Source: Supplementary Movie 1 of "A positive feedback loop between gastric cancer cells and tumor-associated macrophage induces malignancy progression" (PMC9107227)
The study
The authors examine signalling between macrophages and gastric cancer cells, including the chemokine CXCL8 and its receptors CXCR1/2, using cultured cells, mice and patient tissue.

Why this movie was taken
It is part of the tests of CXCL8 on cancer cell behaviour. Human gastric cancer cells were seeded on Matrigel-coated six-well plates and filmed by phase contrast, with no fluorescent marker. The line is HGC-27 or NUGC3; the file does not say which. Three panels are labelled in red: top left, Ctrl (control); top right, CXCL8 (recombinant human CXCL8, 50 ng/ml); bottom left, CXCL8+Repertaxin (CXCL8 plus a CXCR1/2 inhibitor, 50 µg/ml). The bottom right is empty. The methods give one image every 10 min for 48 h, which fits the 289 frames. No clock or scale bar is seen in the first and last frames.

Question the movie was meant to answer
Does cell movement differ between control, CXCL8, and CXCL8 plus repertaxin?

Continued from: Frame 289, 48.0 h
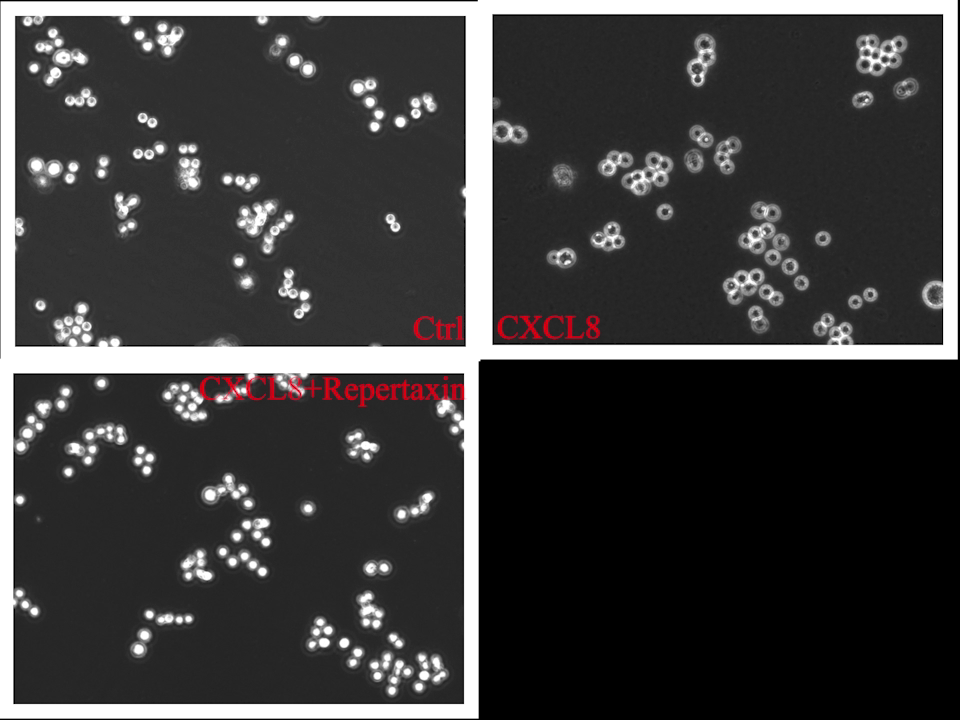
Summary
Human gastric cancer cells on Matrigel survived and multiplied as loosely attached, rounded cells instead of spreading and crawling. Crawling requires integrin grip, actin protrusion and myosin contraction, but no condition showed lamellae or tails over 48 h. Weak grip or high cortical tension is the probable reason.

Division occurred in all three conditions by 6 h. Singles became pairs, then quartets and clusters, sometimes in near-synchronous bursts such as the CXCL8 column by 39.2 h and the repertaxin quartet between 39.8 and 42.0 h. Each field held roughly three to four times as many cells by 48 h, though overlap prevents exact counts. Some divisions came undone: two daughters became one cell again within hours, enlarged, and later broke into three or more lobes that settled into fewer cells.

From about 7 h, groups also came apart, so sister cells were held only weakly. Occasional round cells travelled several diameters while neighbours stayed put. Cortical contraction could drive this, but rolling or local flow could too.

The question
Movement does not differ clearly between conditions, so within this film the answer is no. Tracked displacements nearly coincide: in each condition nine out of ten 3 h intervals cover less than about one cell diameter, and long excursions are similarly rare. With CXCL8, one cell travelled about ten diameters by 23.2 h, but a control cell matched that by 43.3 h, and a repertaxin cell covered seven or eight by 48 h. Movement therefore does not require added CXCL8 and persists with the inhibitor, although receptor blockade itself is not measured. Single, sparse fields, dividing cells and possible flow could hide a modest effect. Replicate fields with a repertaxin-only control would test it.

The paper's companion film of the same three conditions looks different. There, many CXCL8-treated cells have elongated or spread by 48 h, only a few control cells have, and the repertaxin cells remain round. Those cells barely multiply, so it is probably the study's other cell line. CXCL8 may therefore promote spreading in one line and not visibly in this one.

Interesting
First, these cells proliferate while staying round. They may need little adhesion to cycle, as in anchorage-independent growth. Another companion film, with receptor knockdown, shows similar round, multiplying cells in all its panels, while the spreading cells show that the assay can support adhesion. A property of this line is therefore likelier than one poor coating, though the lines are not named. Staining for active integrins and focal adhesions in both lines would test this.

Second, sister cells re-merge. A control cell that divided near 2 h was single again by 5 h, enlarged, and formed four-lobed rosettes at 18.2 and 35.0 h. A repertaxin cell divided near 21 h, was single again by 24.5 h at about its mother's width, and broke into at least three lobes at 36.7 h. CXCL8 cells also merged, so the behaviour is not specific to a treatment. Furrow regression or sister fusion followed by multipolar division is likely. Stacking also happens, as in a control pair that overlapped from 11 to 21 h, but it does not explain the regained width. In detached non-transformed cells, abscission stalls without integrin signals and some cells become binucleate (PMC3741384, PMC6702736), so weak grip could be the cause; that link is a guess. Membrane and histone labels with z-stacks would test it.

Third, one CXCL8 cell began as two lobes that merged within 20 min, stayed swollen and granular until it contracted abruptly at 18.7 h, became a smooth sphere, and turned granular again from 39.2 h. Repeated failed mitosis or eventual death are both possible. Another large CXCL8 cell at the field's edge stayed single for 48 h and enlarged, perhaps arrested or becoming polyploid. FUCCI reporters and DNA content would separate these.

